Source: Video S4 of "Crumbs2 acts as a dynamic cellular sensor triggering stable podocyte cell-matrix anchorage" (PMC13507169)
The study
The authors express GFP fusions of the Crumbs membrane proteins CRB2 and CRB3A, or a CRB3 mutant lacking its intracellular domain, in the human immortalized podocyte line AB8/13, and examine membrane dynamics, cell contacts, substrate adhesion and growth patterns.

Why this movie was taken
It belongs to a set of three live confocal co-cultures, one per construct, accompanying the analysis of long-term growth patterns. Here cells expressing CRB3A-wt-GFP (a transmembrane protein with a GFP tag on its short extracellular part) are mixed with cells expressing only intracellular mCherry. Left panel: GFP green, mCherry red. Right panel: same field, GFP in Fire colours (purple low, yellow-white high), mCherry grey. Green rectangles in the right panel were drawn by the authors to mark cells of interest. Scale bar 20 µm. The printed clock (h) reads 00:00 first and 08:58 last; it may have wrapped past 24 h, so total duration and frame interval are uncertain.

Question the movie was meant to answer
How do CRB3A-GFP cells, including daughter cells after any division, behave towards their neighbours over time?

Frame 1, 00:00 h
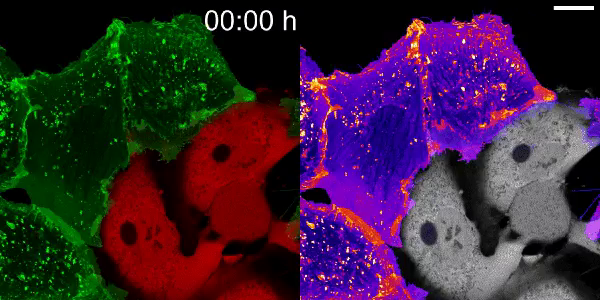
Podocytes are kidney epithelial cells whose contacts and substrate adhesions maintain the filtration barrier. Crumbs proteins are transmembrane polarity regulators; in other epithelia, their short intracellular tail binds partners such as PALS1 and helps organise the apical domain and junctions. Here intact CRB3A-GFP reports where the protein sits in membranes, while soluble mCherry fills the neighbours that lack the construct. The co-culture tests whether CRB3A cells, and any daughters, treat each other differently from mCherry cells.

At the start, the CRB3A cells form a spread, cohesive patch. CRB3A-GFP is strong along their shared borders, though two apposed or overlapping membranes would also add up to a brighter line. It also marks ruffled free edges and many puncta, probably transport vesicles or endosomes, perhaps with some surface protrusions. Dark streaks in the central cell may reflect actin bundles or adhesions shaping its lower membrane.

Where this patch meets the mCherry cells, contact is irregular: the central cell presses a jagged edge against one neighbour, with local CRB3A-rich stretches, while gaps remain nearby. One mCherry cell is smooth and rounded, which could mean mitosis or weak attachment. No CRB3A cell is visibly rounded for division, and a single frame cannot show which side is advancing.

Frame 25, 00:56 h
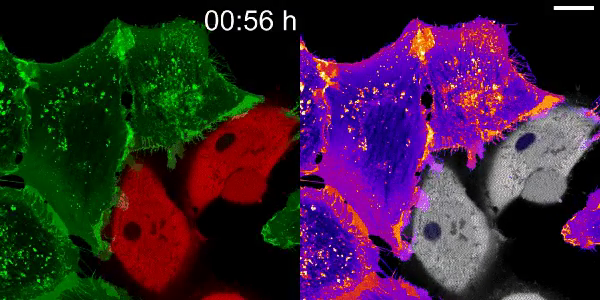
The rounded mCherry cell was probably in mitosis, as suspected. It stays smooth, with no visible nuclear outline, until 00:35, then at 00:37 is abruptly smaller, lobed and blebbing before it rounds up again. Cytokinesis fits, but no separate second daughter is resolved; it may lie out of focus or over its neighbour. Contraction without division remains possible.

In that same interval an mCherry neighbour drops the broad extension that reached toward it, and a cell-free space opens between them. The joint release suggests the two were mechanically linked, their adhesions giving way under actomyosin tension. CRB3A lamellae overlap the flank of this neighbour in small, shifting patches, so contact does not make either cell withdraw completely.

The CRB3A patch is also less stable than its first appearance suggested. By 00:47, holes split the border between two CRB3A cells, while its outer end widens into a CRB3A-rich zone, probably folded or overlapping membrane. The right-hand cell of this pair leaves fine fibres along retreating edges, and its puncta gather centrally, perhaps through endocytic traffic. No CRB3A cell divides in view.

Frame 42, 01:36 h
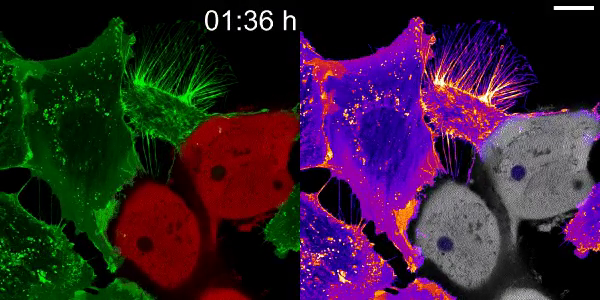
The right-hand CRB3A cell rapidly contracts and gives up much of its spread area. Retraction is fastest from about 01:03 to 01:15 and has slowed by 01:36. Long retraction fibres still trace its old outline, so many anchor points held while actomyosin probably pulled the body inward. CRB3A-GFP brightens along the fibres and the shrinking body, as expected if membrane folds and gathers; new protein is unnecessary. This could be mitotic rounding, but the cell is still an angular wedge with no division figure.

As it withdraws, the CRB3A-rich top of the border disappears, supporting overlap there. A slit opens between the two CRB3A cells, then narrows as they touch again. The adjacent mCherry cell broadens into the vacated space, its flank underlapping or overlapping CRB3A membrane.

The formerly rounded mCherry cell ruffles and respreads. From about 01:03 to 01:10 a faint ring shows inside it where none was visible before, possibly a reforming nuclear envelope, which would fit mitotic exit. A round dark spot appears in its outer lobe by about 01:25, well away from the ring, so it is more likely a vacuole than a nucleolus.

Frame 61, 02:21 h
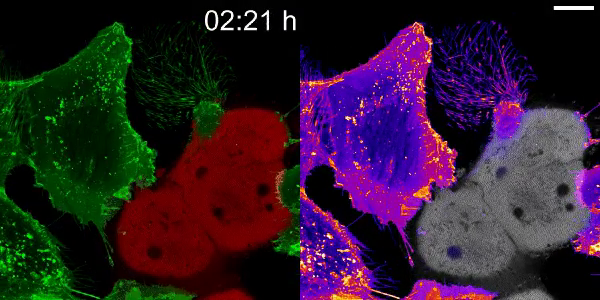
The right-hand CRB3A cell keeps rounding up, which makes mitotic entry more likely than plain retraction. Its wedge becomes an oval by 01:50. Between 01:57 and 02:06 it loses the last contact with its CRB3A neighbour, and by 02:21 only a small footprint remains against the mCherry cell. The fibres turn short and fragmentary on the vacated side, consistent with a body lifting above the focal plane on fibres anchored below. No chromosomes or cleavage are visible, so detachment or climbing onto the mCherry cell remains possible.

Freed on that side, the central CRB3A cell pushes a CRB3A-rich, ruffled lamella into the gap while its tail withdraws to thin fibres. Its left-hand border also loosens, so CRB3A cells do not hold fixed contacts.

The mCherry cells spread until they abut. In the formerly rounded one, a dim, mottled oval emerges from about 01:55, perhaps its nucleus or organelles gathered beside it, while more round dark spots, probably vacuoles, appear around its edge. Mitotic exit remains likely for this cell but unproven, since no second daughter is identified.

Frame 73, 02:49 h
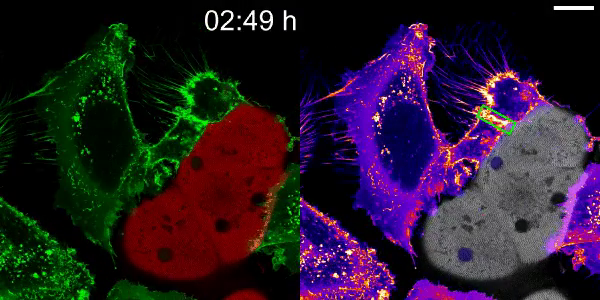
The right-hand CRB3A cell has probably divided: two daughters now seem to respread, making mitotic rounding the best explanation for its earlier retreat. From 02:25, a small ruffled island touches down beside the footprint, spreads along the mCherry flank, and meets the footprint by about 02:39. By 02:49 a CRB3A-rich border separates the two, the contact the authors box. Cleavage was not seen, probably because it happened above the focal plane, so one cell respreading as two lobes is still possible.

The upper daughter puts out a CRB3A-rich, ruffled edge where old retraction fibres converge; these probably guide respreading. The shared border is no brighter than that edge, and two membranes add up there, so selective recruitment is unproven.

The lower daughter joins the central CRB3A cell through bright, curled membrane. That cell narrows, its left edge retracting onto fibres, while its nucleus becomes a clear oval with puncta clustered alongside. Farther right, another CRB3A cell extends its overlap with the mCherry flank.

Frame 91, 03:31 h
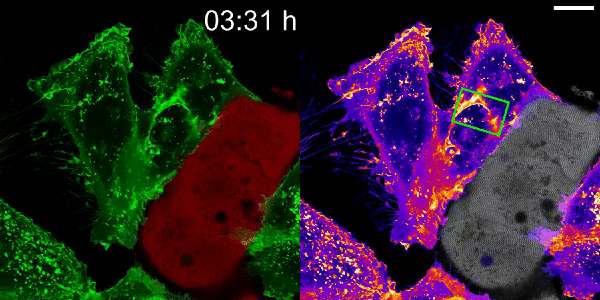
The two probable daughters spread side by side without separating, and each now holds its own dark, CRB3A-poor centre. Those centres are probably reforming nuclei, which strengthens the case for division. The upper daughter advances fastest, ruffling out along the old retraction fibres into a tall wedge by 03:24. The sister border lengthens and bows toward it from about 03:03, as the lower daughter bulges upward. CRB3A-GFP stays strong there but unevenly, with broad bright patches that suggest overlapping, folding membranes as much as a sealed junction.

The central CRB3A cell closes on the lower daughter: a thin bright edge at 03:10 becomes a broad CRB3A-rich sheet, probably a lamella sliding over or under it. The same cell pushes a ruffled corner outward at its upper left while its lower flank withdraws.

The mCherry flank straightens and gives some ground at its lower end, while the right-hand CRB3A cell's long overlap shrinks to a local tongue, so that extension was temporary.

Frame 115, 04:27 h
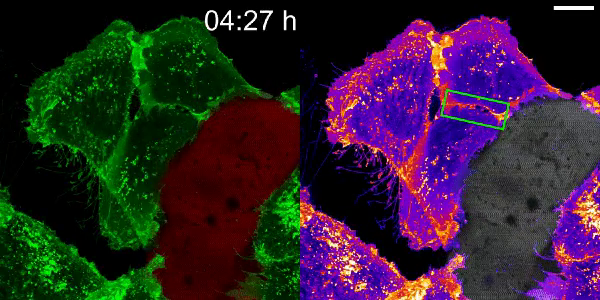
The three CRB3A cells are knitting into one compact patch, the probable daughters re-forming contact with the neighbour lost during rounding. The upper daughter fills the gap with a thin lamella and meets the central cell by about 03:50. Their new border then brightens into a broad, irregular band, now stronger than the sister border, so high CRB3A is not peculiar to sisters. Folded or overlapping membrane could explain it without recruitment.

The sister border changes the other way: its bright arch unfolds by 03:59 into a flatter, thinner line reaching the mCherry flank, probably as the spreading sisters pull out slack. Small gaps along it, and a hole where the three cells meet that narrows and then reopens, suggest contacts still under tension rather than a sealed junction.

Below, the central cell's tail retracts onto a fan of fibres while the lower daughter occupies its foot. The CRB3A-rich sheet there shrinks to a narrow oblique border, which supports my overlap reading. The mCherry flank yields further at its lower end, perhaps pushed or simply retracting.

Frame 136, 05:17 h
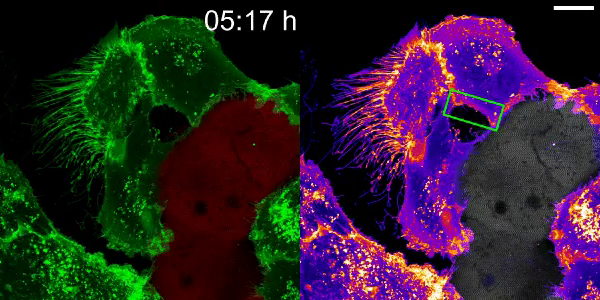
The central CRB3A cell is now contracting much as the right-hand cell did before its probable division, so it may be entering mitosis; retraction without division remains possible. After slow change to 04:51, it withdraws quickly from about 05:00, its outer edge leaving a dense comb of CRB3A-rich retraction fibres. Adhesions evidently hold their tips while actomyosin probably pulls the body inward. Its border with the upper daughter survives, becoming jagged and thick, perhaps because slack membrane folds there.

The probable sisters are meanwhile coming apart. A hole opens in their border near the mCherry flank around 04:44 and widens most by 05:00, before the central cell's main retraction, so that pull is unlikely to be the trigger. They stay joined only beside the mCherry cell, the upper daughter keeping a thin CRB3A-rich rim. Sister contact is therefore no more permanent than others.

The oblique border below fades by 04:44, leaving a shrinking bright patch, consistent with overlapping membrane sliding apart.

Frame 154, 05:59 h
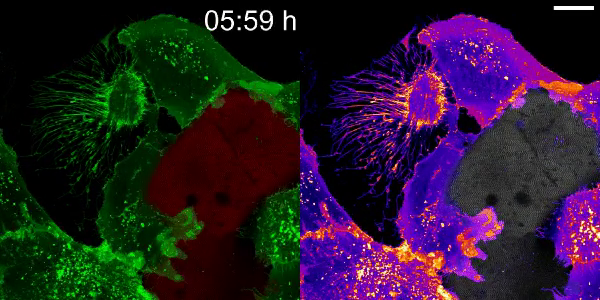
The central CRB3A cell rounds up almost completely, repeating the sequence that preceded the first probable division, so mitotic entry is now the leading explanation. It shrinks fastest up to about 05:38, losing the bright patch shared with the lower daughter and peeling off the upper daughter, until a small oval sits on fibres radiating on nearly every side. Some still span the gap to the upper daughter, so the broad border opens into tethers. No division figure is visible.

Meanwhile the lower daughter sends a lobed, CRB3A-rich lamella across the mCherry cells near where they meet. GFP and mCherry coincide there, so it slides over or under them rather than stopping at contact; the bright patches are probably folds. It also spreads toward the large CRB3A cell below, closing the gap by 05:59.

The sisters have stopped separating and begin to rejoin. Besides their link along the mCherry flank, a thin lamella, apparently from the lower daughter, grows around the free side of their hole and reaches the upper daughter by about 05:52. The hole, about 195 µm² at 05:19, is then enclosed by CRB3A membrane and down to about 125 µm² by 05:57.

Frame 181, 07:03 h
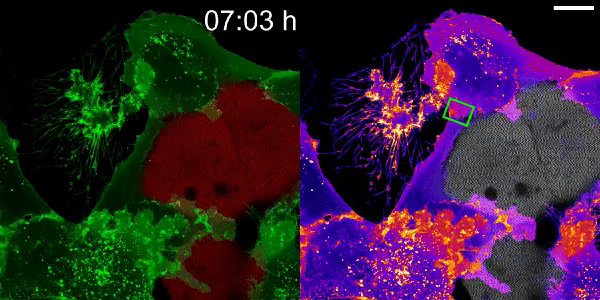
The central CRB3A cell has probably divided, like its neighbour earlier. Its footprint shrinks to a small bright disc against the upper daughter by 06:30 and is still a disc at 06:41. At about 06:46 a first fibrous island touches down among the old retraction fibres, away from the disc, and others follow by 06:53, when the disc has become a CRB3A-rich patch on the upper daughter's edge. By 07:03 the islands have spread and merged into a lobed sheet reaching that patch. Cleavage was not seen, so one cell respreading in several lobes is still possible.

The earlier sisters rejoin, but unsteadily. By 06:06 the lower daughter's lamella bridges most of their hole; by 06:11 its free side has pulled back to a faint haze, leaving contact mainly along the mCherry flank. By about 06:18 the two meet again in the boxed CRB3A-rich contact. Its bright stripe fades by 07:03 while contact persists, suggesting that a transient fold or overlap relaxed, perhaps as the lower daughter stretches into a narrow, straight-edged strand under tension.

The large CRB3A cell below probably sends its bright, ruffled lobes over the lower daughter's foot. The tongue between the mCherry cells lengthens to 06:41, then ruffles and broadens as those cells part.

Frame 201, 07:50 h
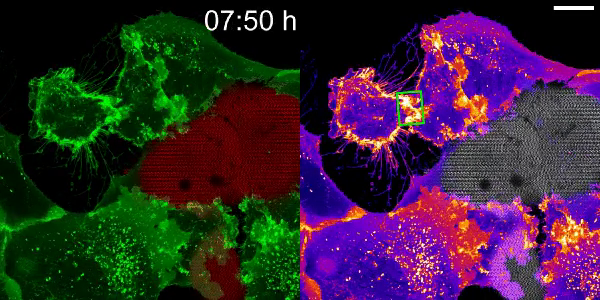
The central CRB3A cell has now almost certainly divided. From about 07:10 its respreading membrane resolves into two bodies, and by 07:33 each has a ruffled outline of its own and a CRB3A-rich border lies between them, the new sister contact the authors box. The outer daughter fills in over the old retraction fibres. The inner one spreads faster, climbing along the earlier upper daughter into a wedge and pushing their bright border inward, probably by sliding over or under it.

The new sister border stays very bright to 07:50 but is short and jagged, with fibres crossing the gap above it. Free edges and, earlier, the border with the upper daughter are nearly as bright, so folded membrane still suffices.

The earlier sisters lose their visible contact. The lower daughter's strand thins to a narrow band through 07:33, probably under tension, and by about 07:45 the new inner daughter has spread across its tip. At 07:50 a faint remnant of the strand still runs up the mCherry flank, but it now meets the inner daughter, a non-sister, in place of the upper daughter.

Below, CRB3A membrane overlaps more of the lower mCherry cell, from about a third of its visible area at 07:03 to about two thirds.

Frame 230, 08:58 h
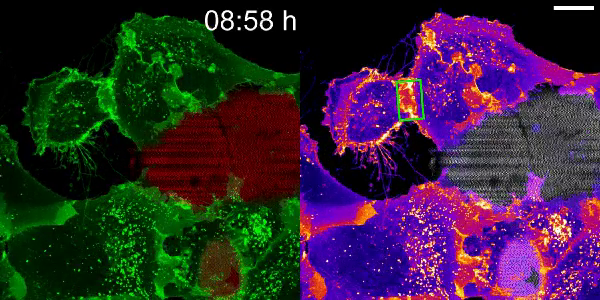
The new sisters consolidate their contact while they respread, and they are still joined at the end. Their jagged border lengthens into a narrow, very bright stripe by 08:13. From about 08:40 the line dims into a more moderate CRB3A band, its peak signal down by about 30 percent by 08:56. That fits folds or overlap relaxing better than steadily accumulating junctional protein. Bright internal patches in the outer daughter, probably dorsal ruffles, also fade as it flattens, while its lower side keeps retraction fibres.

The lower daughter of the first pair is losing its last tie to this group. Its faint CRB3A sheet along the mCherry flank, now joined to the inner daughter, thins through 08:34 and is broken by about 08:49, so the mCherry edge faces the gap.

Below, CRB3A cells close the cleft between mCherry cells by about 08:04 and overlap nearly all of the smaller one, over 90 percent of its visible area at the end, as it becomes a compact oval. They clearly accept mCherry neighbours, and sister cohesion varies: the first pair parted, while this pair was followed only briefly.

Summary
Podocytes hold neighbours and substrate through contacts and adhesions that they continually remodel. CRB3A-GFP marks their borders, ruffles, puncta and retraction fibres. At 00:00 the CRB3A cells form a spread patch beside mCherry cells. The right-hand cell contracts from about 01:03 and is reduced to a small footprint on an mCherry cell by 02:21, its fibres tracing the old outline. Two probable daughters respread from 02:25 and share a border by 02:49. By 04:27 they have rejoined the central cell.

The central cell then repeats the sequence: it retracts from about 05:00, is a small oval by 05:59, and respreads from about 06:46 as two bodies, clear by 07:33. Rounding probably lifts each body on actomyosin tension while anchored fibres keep its place, but no cleavage was seen.

A hole splits most of the first sisters' border from 04:44; they rebuild contact between 05:52 and 06:18, then lose it by about 07:45 as a new daughter spreads between them. The second pair is still joined at 08:58. CRB3A lamellae also overlap mCherry cells, extensively by the end.

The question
The movie answers partly. CRB3A cells neither avoid mCherry neighbours nor stay only with their own kind: they abut and overlap mCherry cells (05:59, 08:58). Probable daughters first respread side by side and form a CRB3A-rich contact (02:49, 04:27; second pair 07:33–08:58). They also join non-sisters, with equally bright or brighter borders (04:27). Sister contact is not necessarily lasting, since the first pair separates and the second is followed for under two hours.

The companion co-cultures, whose constructs are inferred from file order, help place this. In the one taken as CRB2, a dividing cell's daughters keep a broad, bright contact from 10:50 to the end at 15:40. In the one taken as the CRB3 mutant lacking its intracellular domain, two daughters first touch, then move apart until only a thin strand joins them about 3.5 hours later. Cells in both also overlap mCherry neighbours, so that behaviour is not special to CRB3A. With one division followed in each, and two here with opposite outcomes, CRB3A cannot be said to hold sisters together or to part them.

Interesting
1. Each rounding cell keeps a footprint on a neighbour, mCherry at 02:21 and CRB3A at 06:30, and its daughters respread over the old fibres. In other cell lines daughters respread along retraction fibres into the mother's footprint (PMC7614879), and mitotic cells strengthen adhesion to neighbours (PMC10104879). The two may together preserve position here. I am fairly confident of the pattern, less so of its function. Cutting fibres by laser, or blocking integrins, while imaging DNA in z-stacks would test it.

2. New borders begin bright, then thin or dim while contact persists (sister border 03:31–04:27; second pair 08:13–08:58, peak down about 30 percent). Relaxing folds or overlap may explain this better than junction assembly; confidence is moderate. A second, inert membrane marker would give the ratio, and ZO-1 or PALS1 labelling would show whether junctions mature.

3. By 08:58 the smaller mCherry cell is a compact oval with CRB3A signal over more than 90 percent of its visible area. It could be overgrown, rounding for mitosis, being displaced or being engulfed; confidence in any one is low. Confocal stacks, longer imaging, a viability dye and mCherry cells mixed with unlabelled controls would distinguish these.

